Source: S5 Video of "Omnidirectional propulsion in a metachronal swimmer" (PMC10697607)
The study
The authors film freely swimming ctenophores (comb jellies, Bolinopsis vitrea, collected in Bermuda) with three synchronised orthogonal high-speed cameras, track them in 3D, and relate their paths to the beat frequencies of their eight rows of ctenes (paddles of bundled cilia). They also build a mathematical swimming model.

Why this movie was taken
It is one of four example recordings, each illustrating a different way of using the ctene rows. The animal is unstimulated and no dye is used. Three panels are the greyscale camera views (top left, top right, bottom left). Coloured circles are tracked points: red, apical organ; blue and green, the two tentacular bulbs. Bottom right is a plot of frequency f (Hz) against time (s), with a red dashed line as time cursor; the blue dots and black curves are not explained in the text, but are probably beat-frequency measurements and smoothed curves for rows. Filmed at 600 frames per second; the cursor runs from 0 to about 0.97 s. No scale bar; the filmed volume is 30×30×30 mm and mean body length in the study is 7.8 mm.

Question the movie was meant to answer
How do the beat frequencies of the ctene rows compare during this sequence, and how does the animal move?

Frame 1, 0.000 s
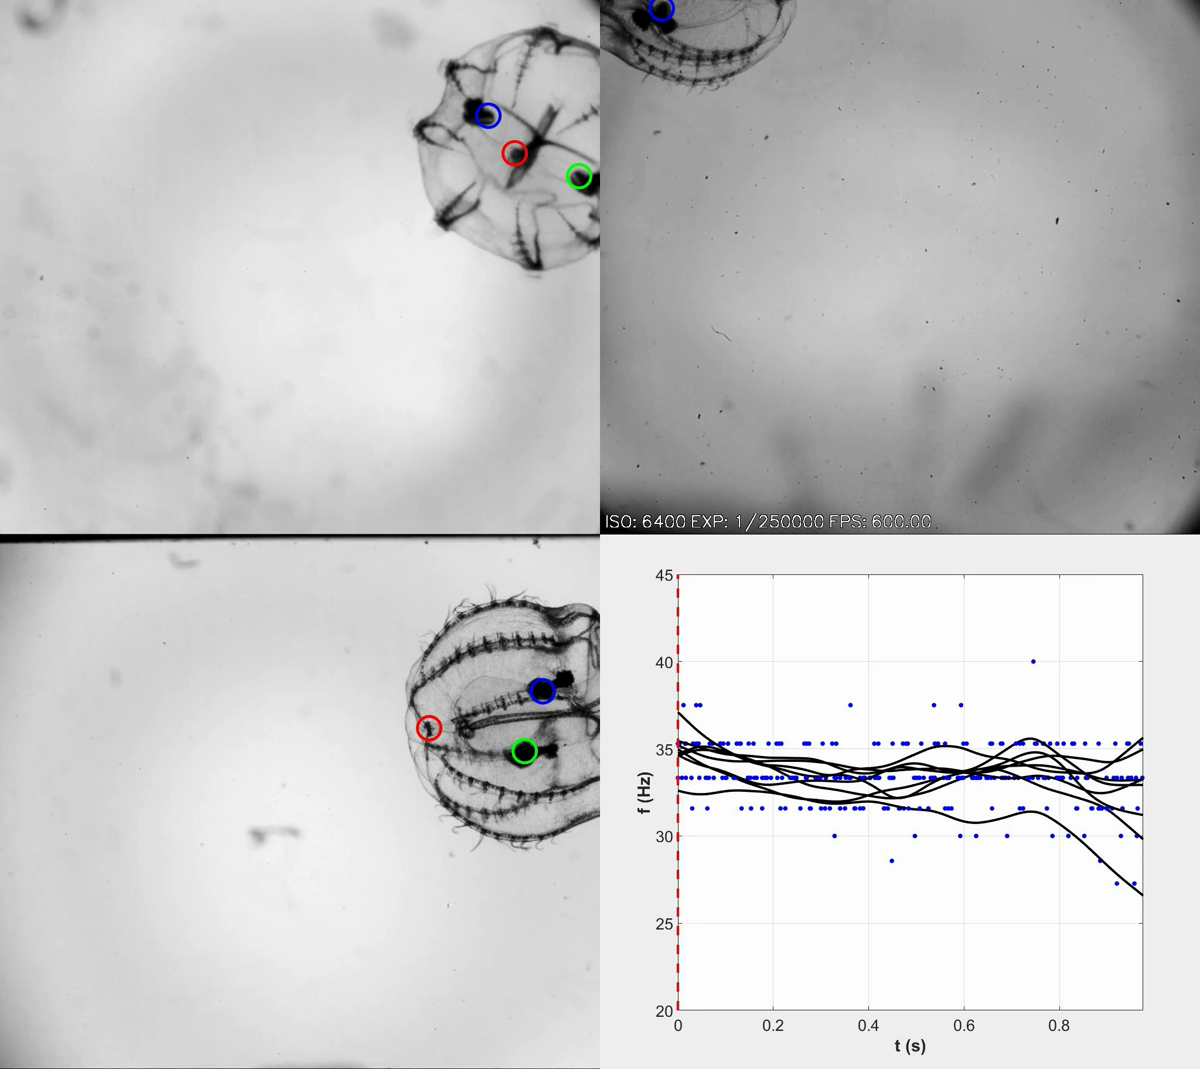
This is *Bolinopsis*, a jelly-bodied animal driven by eight meridional rows of ctenes, each ctene a paddle of thousands of bundled cilia. Ctenes in a row beat in sequence as a metachronal wave. From other work, the apical organ's balancer cilia pace the rows through ciliated grooves, while nerves and calcium entry can change beat rate or reverse the stroke. The usual power stroke points toward the aboral pole and drives the animal mouth first. Eight separately adjustable rows could steer: equal beating should give nearly straight swimming, and unequal beating a turn. The recording tests this by setting row frequencies against the 3D path.

The rows are active and closely matched now: the fitted curves, probably one per row, start at about 32.5 to 37 Hz. The points lie on discrete levels because periods are counted in whole frames (17 frames is 35.3 Hz, 18 is 33.3), so small differences between rows mean little. In side view the apical organ points into the open volume, with the tentacular bulbs and pharynx behind it, and ctenes project from the profile at differing angles, as expected of cilia caught at different stroke phases. One frame cannot show whether the animal is moving mouth first or apical organ first.

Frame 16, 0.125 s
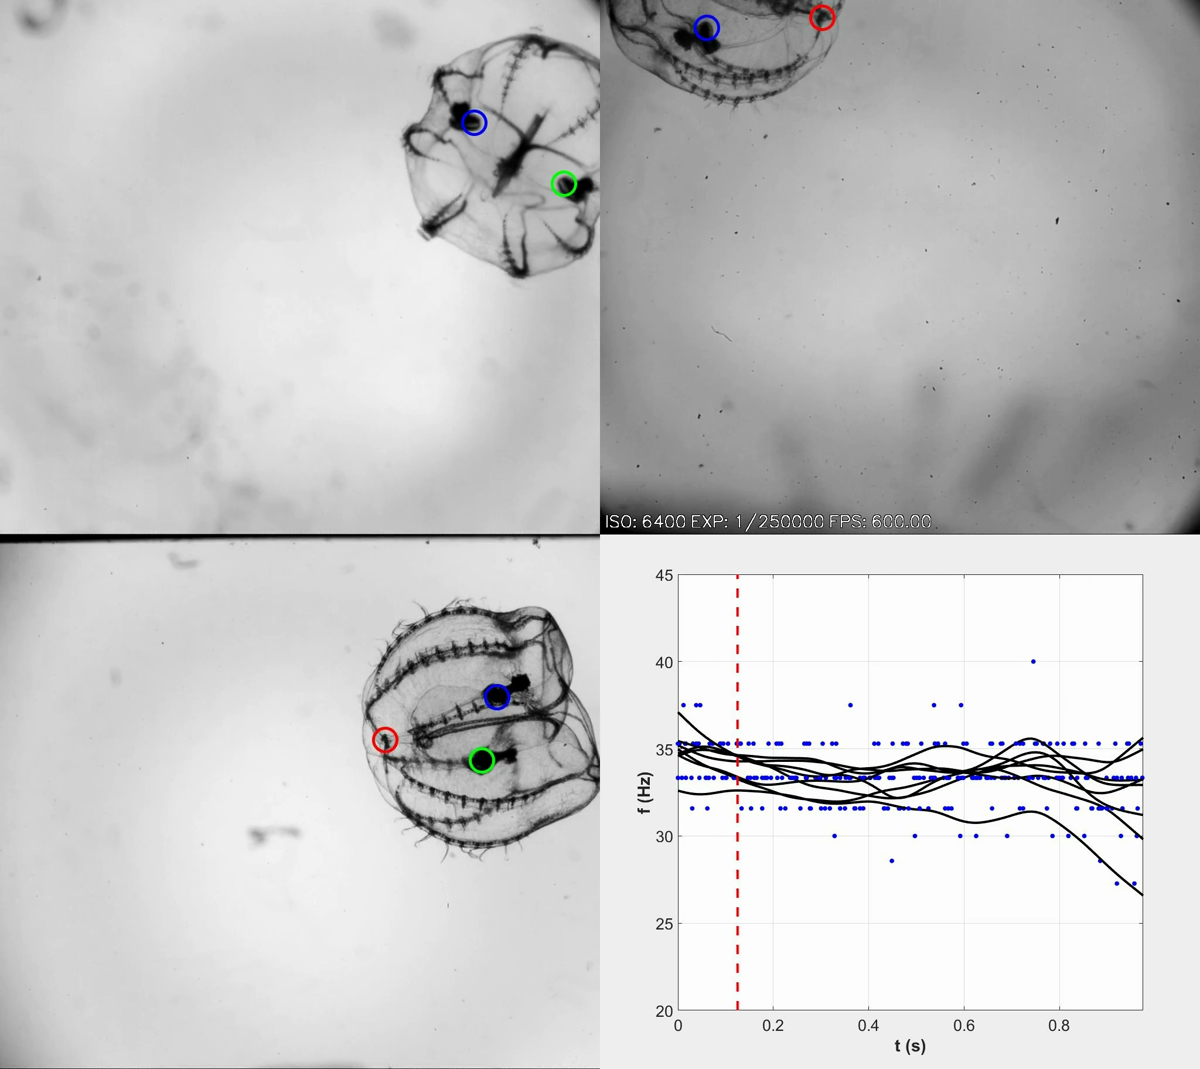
The animal is swimming apical organ first, which answers the direction question left open at the start. Two orthogonal views agree that the apical organ leads and the pharynx and mouth end trail. If the panel spans about 30 mm, it covered a little over 2 mm, or about 18 mm/s, in some four beat cycles. The ctenes show how: on the outer row in side view, straight, outstretched ctenes sweep toward the mouth, then lie flat, curl and return close to the body. The power stroke is therefore reversed in that row, and the path implies the same for most others. In other ctenophores, such reversal follows calcium entry into the ctene cilia; nothing here reports calcium.

The fitted frequencies have narrowed to about 32.5–35 Hz, although smoothing is least reliable near the record's start. Nearly equal rates do not mean a straight course: the body axis already swings by some 3–4° (about 30° per second), partly in the plane of the tentacles, with no measurable roll.

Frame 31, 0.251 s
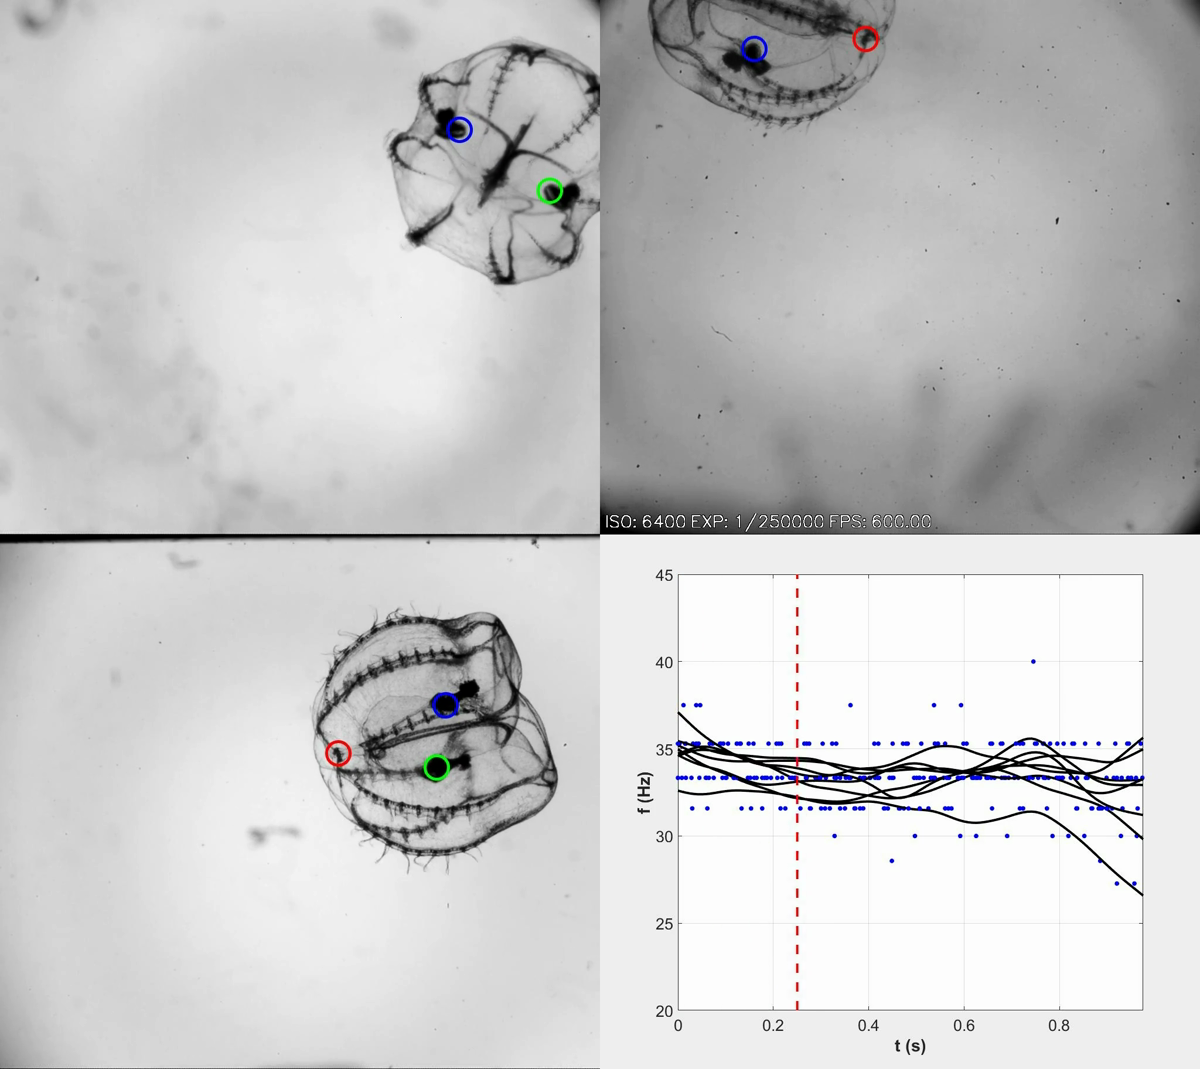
The animal keeps swimming apical organ first at nearly constant speed. It advances about a fifth of a body length in roughly four beats, or about 1.6 body lengths per second (near 20 mm/s on the earlier scale). The rows must still be supplying thrust, because a gelatinous body this small would lose speed quickly if it merely coasted. The lobes at the mouth end hold their shape, so ctenes rather than muscle contraction are driving it.

The path runs almost along the body axis. That axis turns slowly, about 3–4° further in the same sense in side view, while the end-on view shows the line between the tentacular bulbs unrotated, so there is no measurable roll. The fitted frequencies have eased to about 32–34.5 Hz and remain within some 2 Hz, which fits nearly balanced thrust. The slight turn could come from that small imbalance, from unequal stroke amplitudes, or from rotation already under way; this interval cannot separate them.

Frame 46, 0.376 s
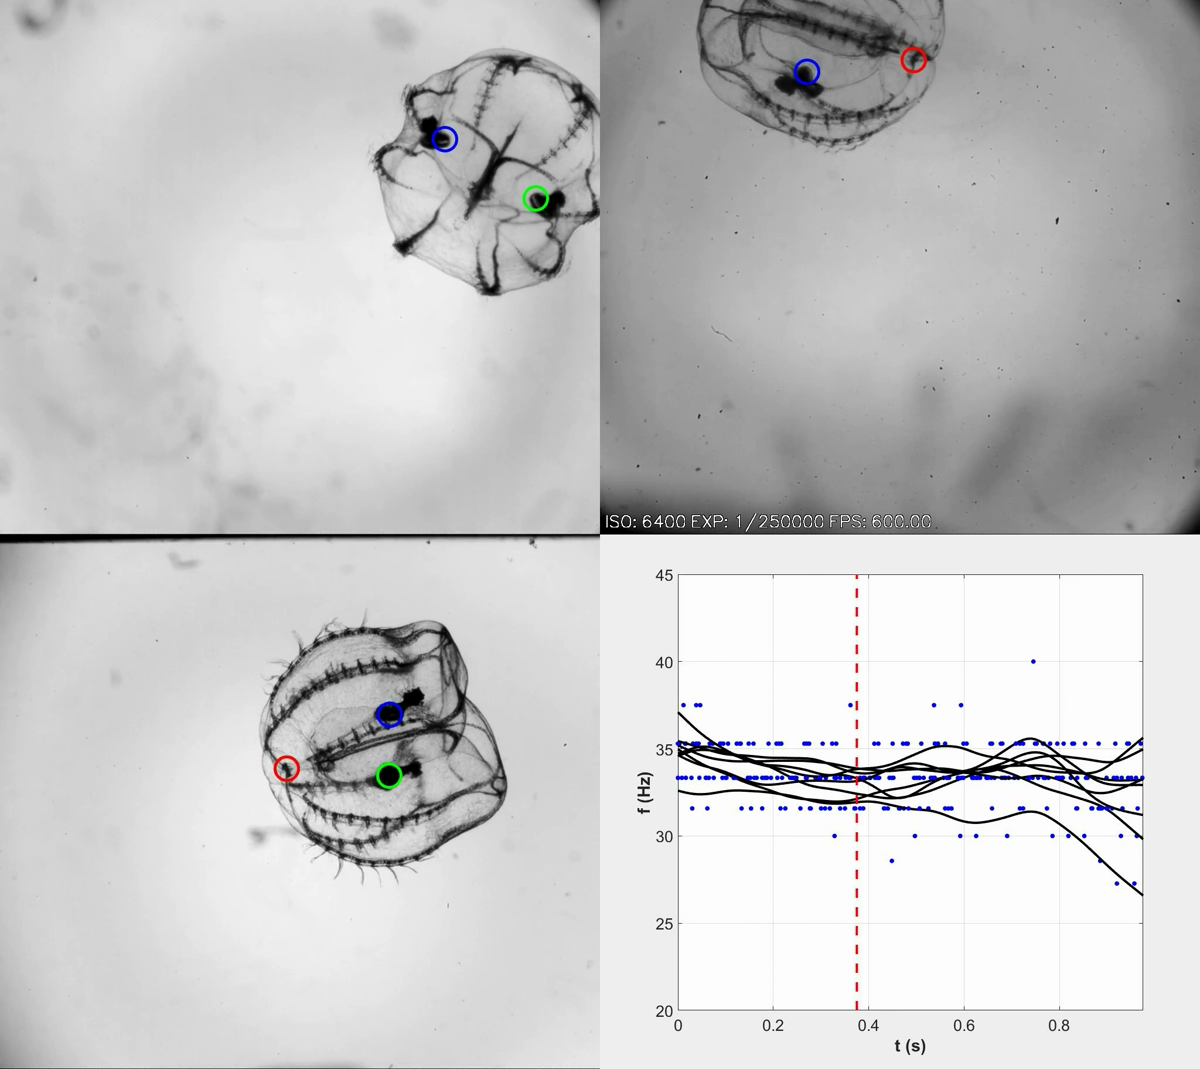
The animal keeps up its apical-organ-first run, so the rows are still delivering sustained thrust. Apical organ and tentacular bulbs advance another fifth to quarter of a body length in about four beats, slightly faster than before. Both outer profile rows cycle at about 33 Hz and drive toward the mouth: straight ctenes swing from the apical side to the mouth side, then return curled, with the tips trailing. Ctenes nearest the mouth stroke first and the wave runs toward the apical organ, against the power stroke. Antiplectic coordination of this kind is known from other ctenophores (PMC7576154), but a wave arriving at the apical organ last means that this organ is probably not launching each beat.

The fitted frequencies have drawn closer, to about 32–34 Hz, yet the body axis swings a further 3–4°, again without measurable roll. A turn that continues as the rows converge hints that frequency differences alone do not set it; unequal stroke amplitude or lingering rotation could contribute. The narrowing, however, is smaller than the one-frame measurement step, so this is weak evidence.

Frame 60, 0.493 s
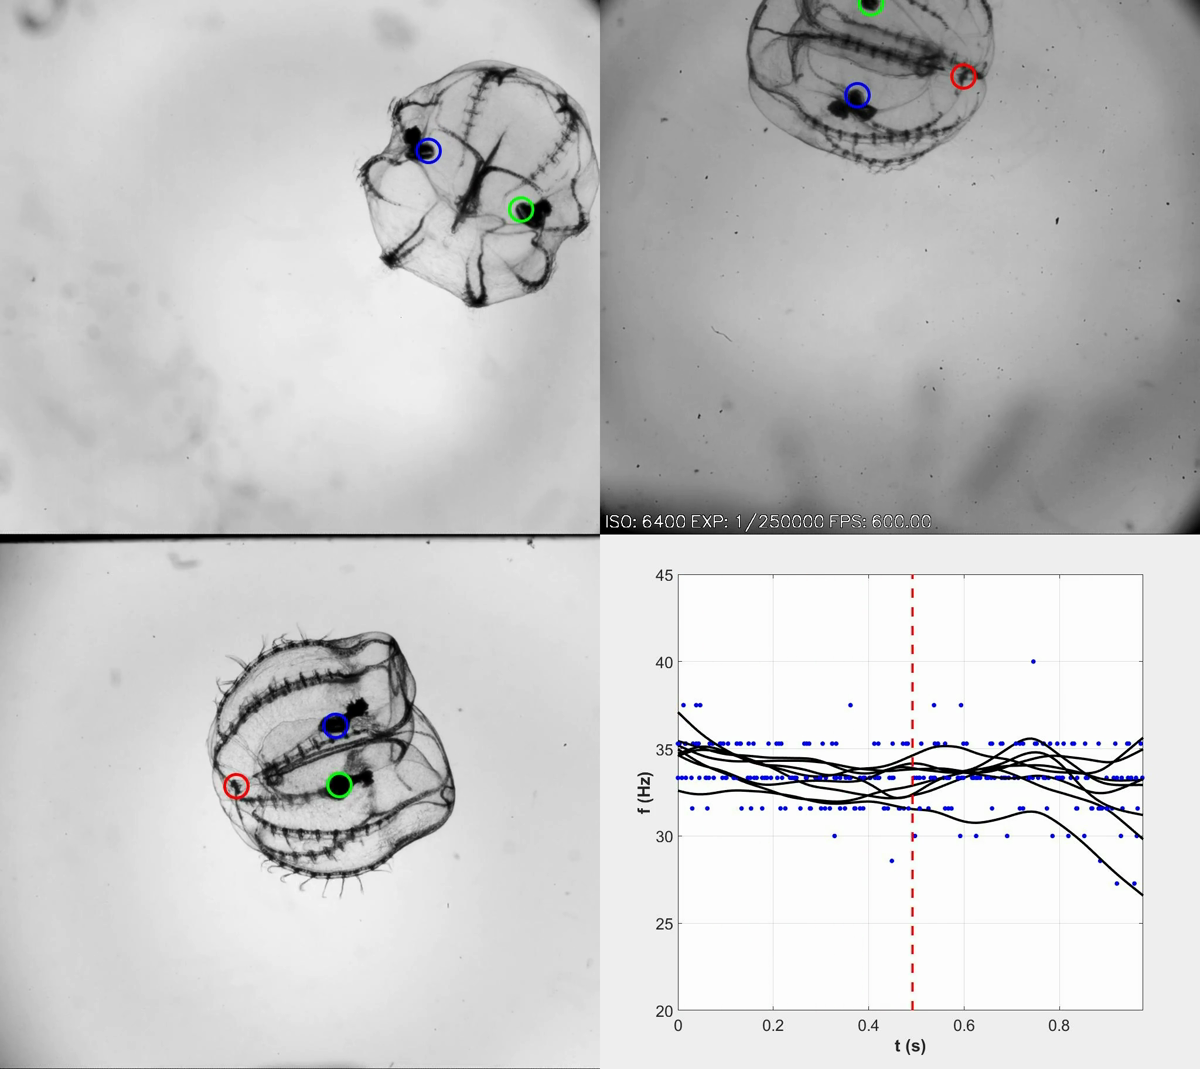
The animal keeps its apical-organ-first run, and its rows are spreading apart in frequency. The fitted curves now span about 31.5 to 34.7 Hz, wider than the 2 Hz of the last interval. They parted into a group near 34 Hz and a group near 32 Hz around 0.44 s; some of the slower group are now recovering, while one has eased to the bottom, with isolated slow beats near 30 and 28.6 Hz. Individual rows are thus probably drifting separately, but the gap is still only one to two measurement steps and no row has clearly left the rest.

This has not changed the path. Apical organ and tentacular bulbs advance about another fifth of a body length in four beats, slightly faster than before. The axis swings about 4° more, at the earlier rate and with no clear roll, and most of the swing now lies in the tentacle plane. The turn therefore continues at a similar rate as frequencies first converge and then spread, so it does not simply follow their spread. The ctenes of both outer rows return to an extended pose about every 58 ms, consistent with two beats near 34 Hz.

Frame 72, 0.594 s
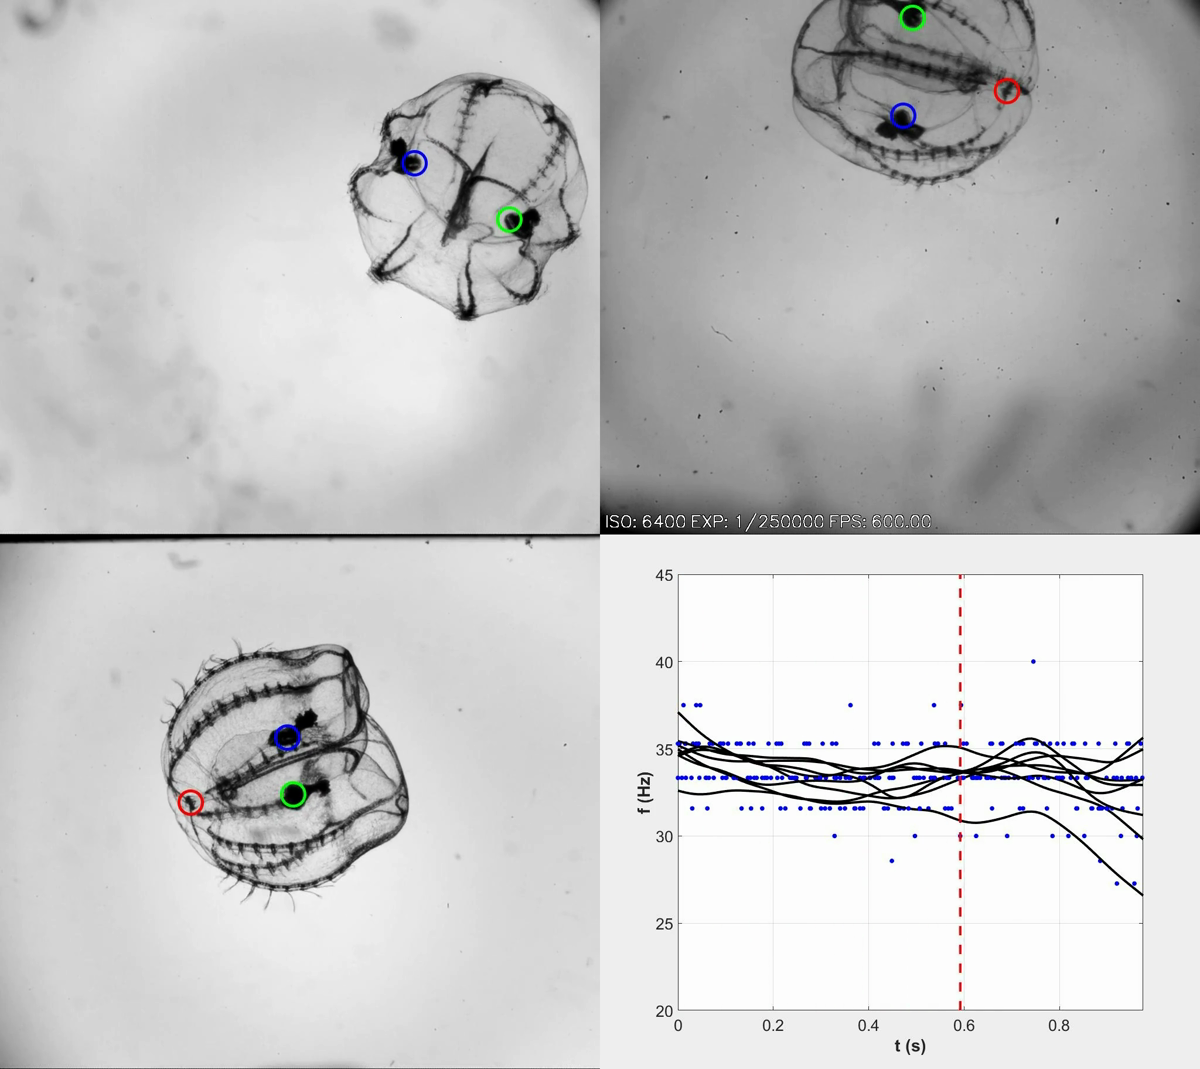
The animal holds its apical-organ-first run while one row beats more slowly than the rest. Most fitted curves have drawn together near 33.5–34 Hz and one sits near 35, but the lowest has eased to about 31 Hz. That gap of about 8% is clearer than before, and slow beats at 30 Hz nearby support it. Four balancer clusters pace the comb rows (PMC12912722), fewer than the eight rows, and the waves here start near the mouth; a single slow row therefore more likely reflects excitability along that row than its pacemaker, though neither is reported.

The other rows still supply the thrust. Apical organ and tentacular bulbs advance just over a fifth of a body length in about three and a half beats, roughly 24–25 mm/s on the earlier scale, so speed has not fallen and is slightly higher. The axis swings another 3–4°, mainly in the tentacle plane, with no measurable roll. A slow row on the inside of this turn would favour it, but the curves are not assigned to rows, and the turn began before the gap opened.

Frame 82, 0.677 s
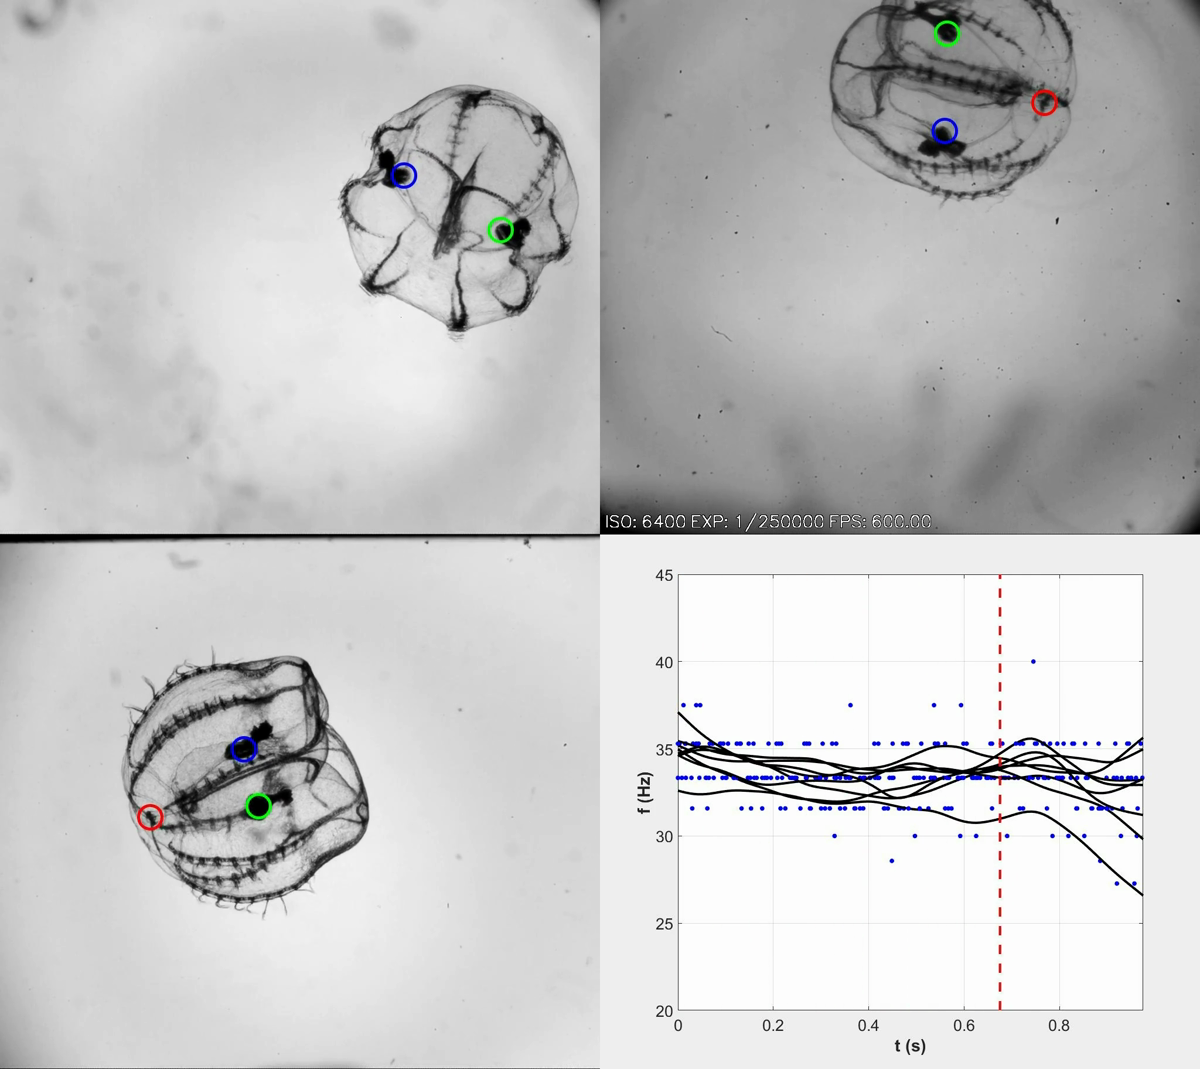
The slow row has levelled off, and the animal keeps its apical-organ-first run. The lowest fitted curve bottoms out near 31 Hz and edges up slightly, while the others lie at about 33–34.8 Hz and change order as they cross. One row therefore stays slower while its neighbours only drift, which fits independent adjustment of that row better than an animal-wide change in drive. Repeated 30 Hz beats support the gap. The ctenes suggest which row it is: the outer profile row on the side toward which the body tilts beats at about 32 Hz, while the other rows visible in side view beat at 33–34 Hz.

Thrust is undiminished: apical organ and tentacular bulbs advance about a sixth of a body length in under three beats, roughly 25 mm/s on the earlier scale. The body axis swings another 2–3°, almost all in the tentacle plane, without clear roll. The slow row probably lies on the inside of the side-view tilt, where it would help that turn, yet the turn has not quickened while it persisted. This weakens the idea that the slow row drives it.

